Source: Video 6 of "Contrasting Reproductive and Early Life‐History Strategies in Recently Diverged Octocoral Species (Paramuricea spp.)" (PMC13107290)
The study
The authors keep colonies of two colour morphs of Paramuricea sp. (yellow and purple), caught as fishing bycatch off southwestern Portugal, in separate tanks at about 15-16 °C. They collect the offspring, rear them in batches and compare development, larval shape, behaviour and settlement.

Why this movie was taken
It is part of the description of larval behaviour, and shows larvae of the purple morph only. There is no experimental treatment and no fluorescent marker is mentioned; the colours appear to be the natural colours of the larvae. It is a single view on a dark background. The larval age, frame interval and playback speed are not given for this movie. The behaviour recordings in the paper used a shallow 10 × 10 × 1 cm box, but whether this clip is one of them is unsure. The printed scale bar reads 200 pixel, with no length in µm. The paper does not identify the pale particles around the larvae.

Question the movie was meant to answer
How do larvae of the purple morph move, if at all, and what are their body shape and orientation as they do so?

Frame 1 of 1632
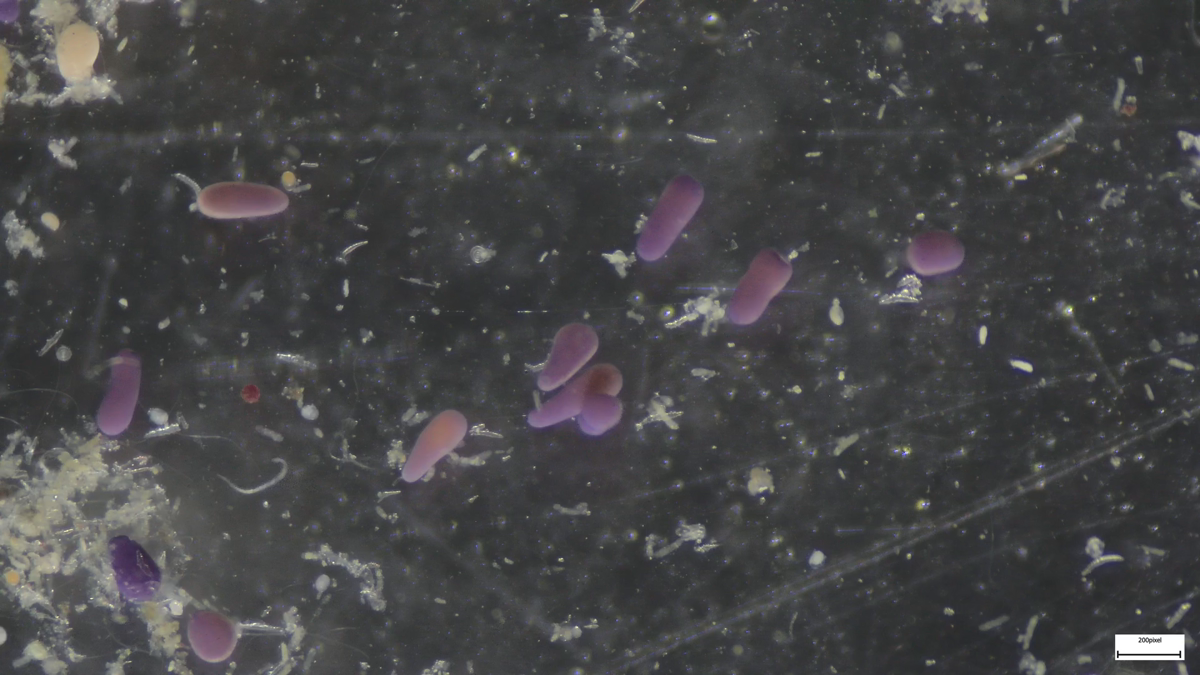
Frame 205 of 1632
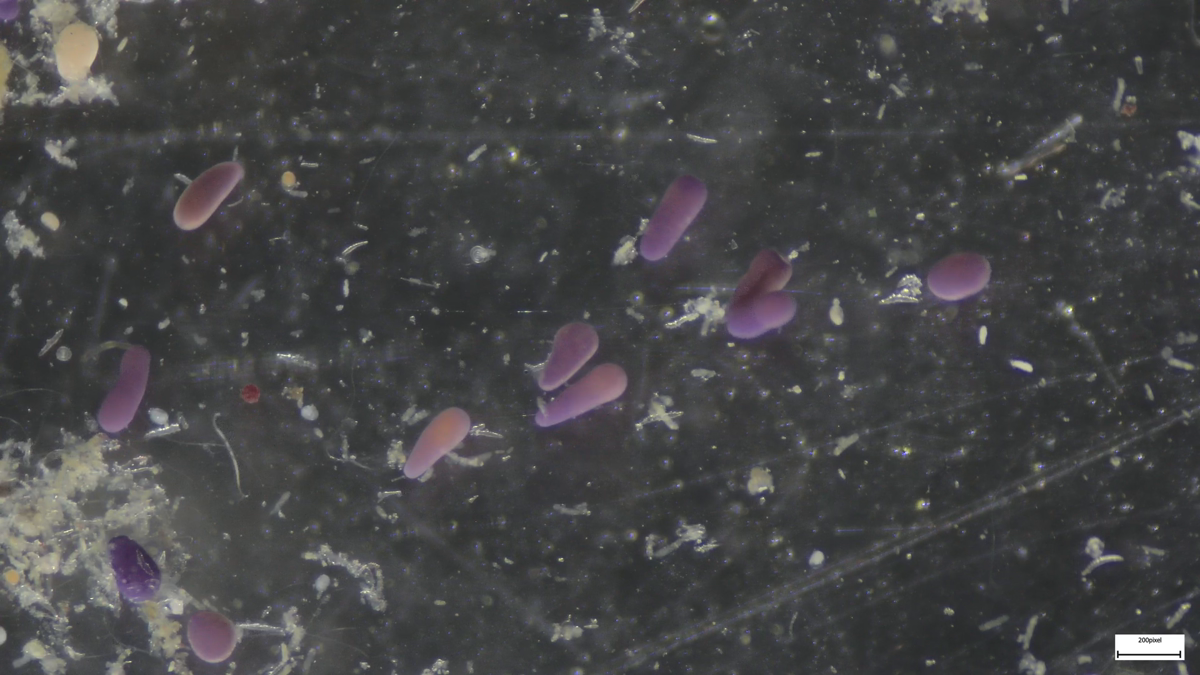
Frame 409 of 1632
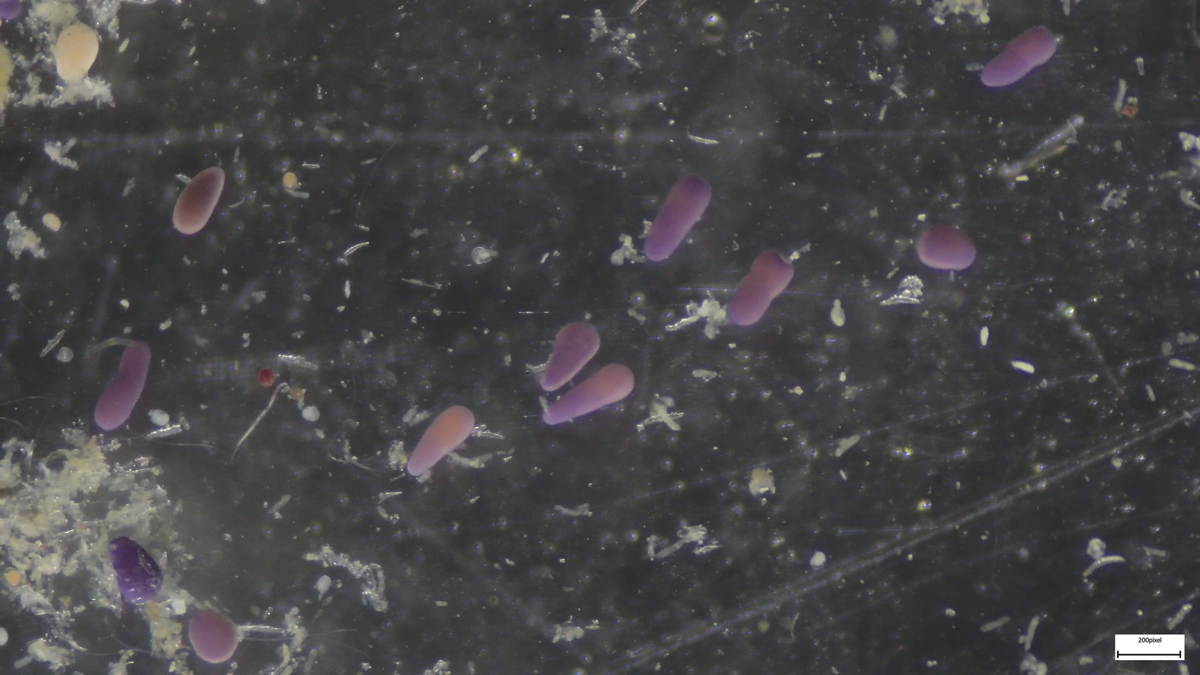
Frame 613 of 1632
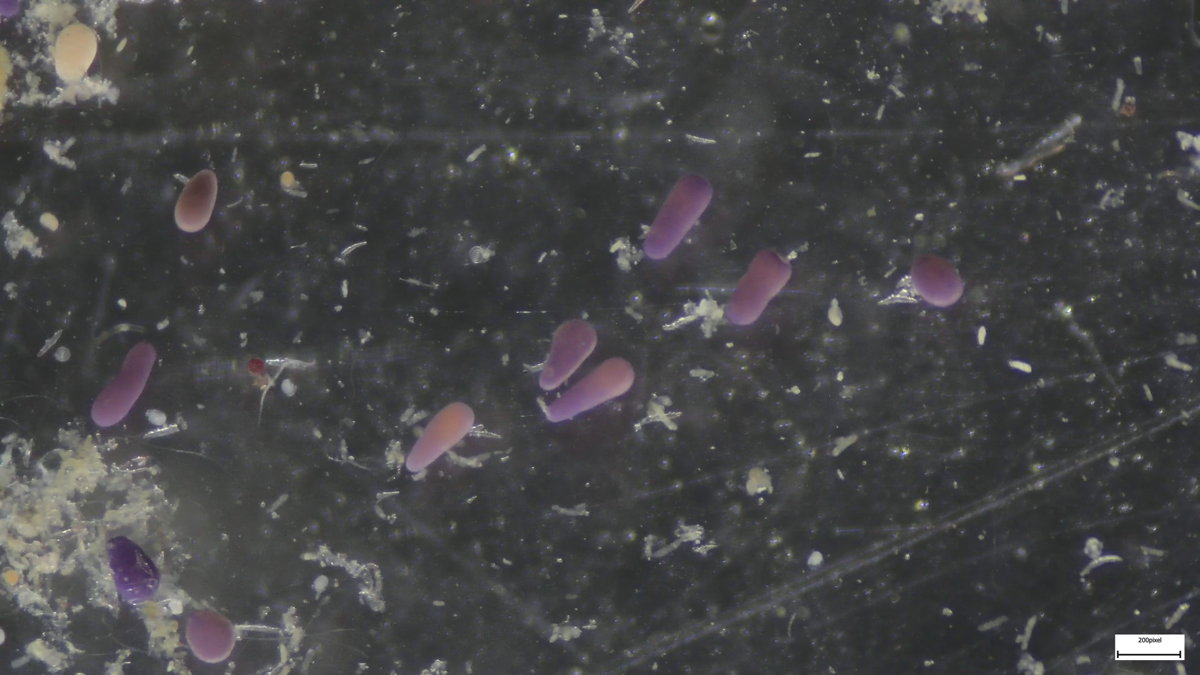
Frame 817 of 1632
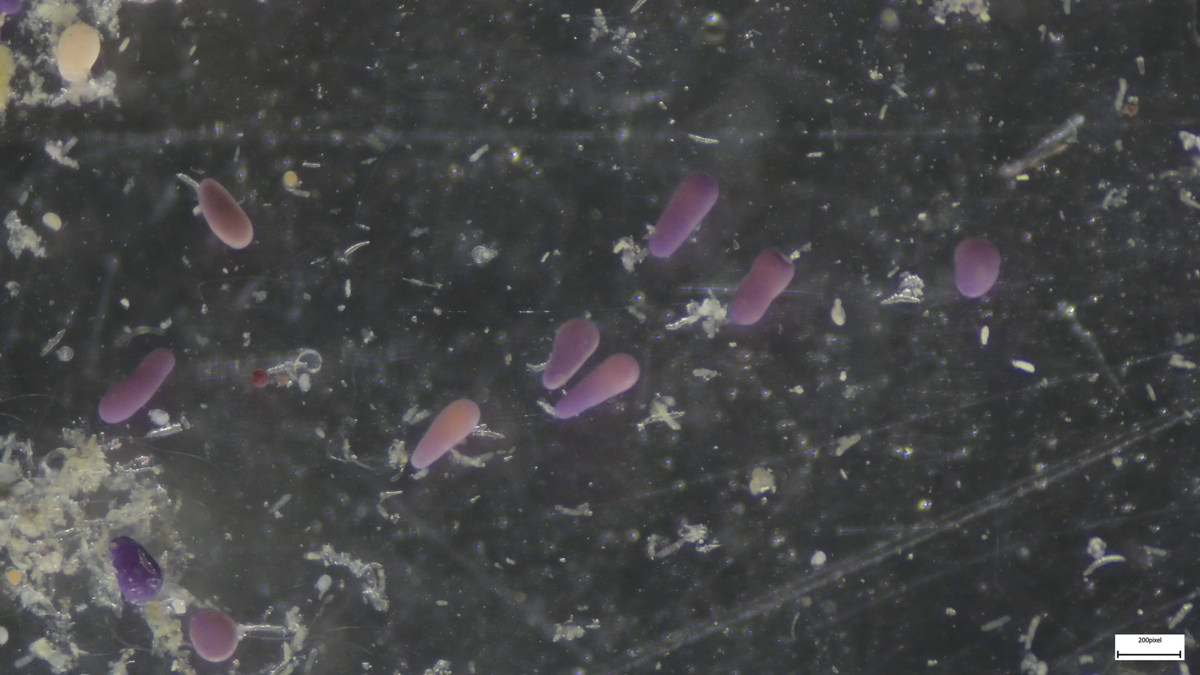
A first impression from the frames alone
Cream, larva-shaped bodies in a purple-morph culture, and none seen moving. Several bodies match the planulae in size and form but lack purple colour. The two near the dish edge keep the same spacing from frame 1256 to 1349, and the cream oval holds its place for about 900 frames. They could be unpigmented offspring, carry-over from the yellow morph, dying larvae that lost pigment, or non-larval objects. As the study compares morphs, the distinction matters for inheritance of colour and for purity of batches.

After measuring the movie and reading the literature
Rare cream larvae among purple coral larvae
A dish said to hold purple coral larvae also holds about four cream, larva-shaped bodies, and one of the four slowly turns, so that one is probably a live larva without the purple colour, of unknown parentage.

The origin of these bodies cannot be tested here: there is no genotype, no viability stain and no follow-up of colour. What the movie does show is that a batch presented as purple-morph larvae contains a few cream ones. I find four, against roughly 25 purple larvae: an oval stuck to debris, an elongated body at the left edge that the first reader did not list, and a straight and a bent body near the dish edge. Three could be measured for colour. Their Lab a* is 1-5 and b* 14-16, whereas purple to pink larvae in the same frames have a* 13-18 and b* -17 to +2. Same-frame comparison makes lighting or white balance an unlikely cause.

The claim that none moves fails for one of three tracked bodies. The oval holds its place for nearly 900 frames and the straight body does not turn. The bent body's axis turns from 146 to 134 degrees, including while the camera is still. Its sideways shift alone is not evidence, since loose debris shifts by a similar amount, and its change of bend is uneven and clearest after camera moves. I infer that this one is a live planula. For the other three, life or death is open; several purple larvae lie equally still.

Parentage is a guess between a few sources. Yellow-morph carry-over is disfavoured by separate tanks, spawning weeks apart, and the orange, partly translucent look of yellow larvae. The bent body's length/width of 3.3-3.8 is close to older purple larvae, but the straight body, at 2.2-2.5, is nearer the yellow mean and also fits younger or older purple larvae. So shape helps in one of two. Pigment-poor purple offspring and larvae of another octocoral are both plausible; white club-shaped planulae are known in red coral. Faded living larvae are possible, though no intermediate colour was measured.

The source text I read does not mention cream larvae in purple batches, and the figures I opened (4, 6, 8, 9, 13) show purple stages as purple to pink. Figure 10, on swimming, was not opened. My searches found no report of the same thing. The other purple movies show single larvae or a few eggs and cannot test frequency.

The finding is small: four bodies, one moving, one movie. It matters because colour is used to tell the morphs apart. Genotyping single cream larvae against the tank colonies would separate a pigment variant from a mixed batch.

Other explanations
1) Larvae of another octocoral brought in with bycatch or seawater (about 0.28). For: few, uniform, colour gap; Corallium rubrum planulae are white and club-shaped. Against: no other species named in the text I read; not shown to be in these tanks.
2) Yellow-morph carry-over (about 0.17). For: pale warm colour; A's stout shape. Against: separate tanks, spawning gap of 17-41 days, yellow larvae orange with a translucent end; bent body long. Shape cannot exclude an individual.
3) Living larvae that lost colour with age or ill health (about 0.12). For: pinker larvae exist. Against: none measured between a* 5 and 13.
4) Yellow-purple hybrid (about 0.03). Admixture is reported where morphs meet; timing and separate tanks argue against.
5) All four dead or non-larval (about 0.05). The bent body's turn argues against it for that body only. Open for the other three; yet purple larvae can be just as still.

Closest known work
Nearest opened paper: the source, PMC13107290, which treats offspring colour as morph-specific. What is left as new: about four cream bodies in a purple batch, one turning. PMC9912747 (opened, passages): adult genetics of the two colour lineages, some admixture in sympatry; no larval colour. PMC7581755 (opened, passages): white C. rubrum planulae beside other gorgonian species; differs in being between species. Searches in checks showed, by titles and openings, no report of unpigmented larvae in a purple Paramuricea brood; open-access coverage only.

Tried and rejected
A first colour threshold missed the bent body and oval and was loosened; the a check point value for the bent body fell off the body and is not used. Brightness masks merged a reflection with the bent body in some frames, so I re-measured with a warm-colour mask and two static particles. The filament was a poor reference (match down to 0.66). Camera pan or dish rotation as the cause of the turn was rejected because body A does not share it; translation was dropped as evidence because debris shifts as much. The purple1 track has a match near 0.5 and is only a qualitative moving control.

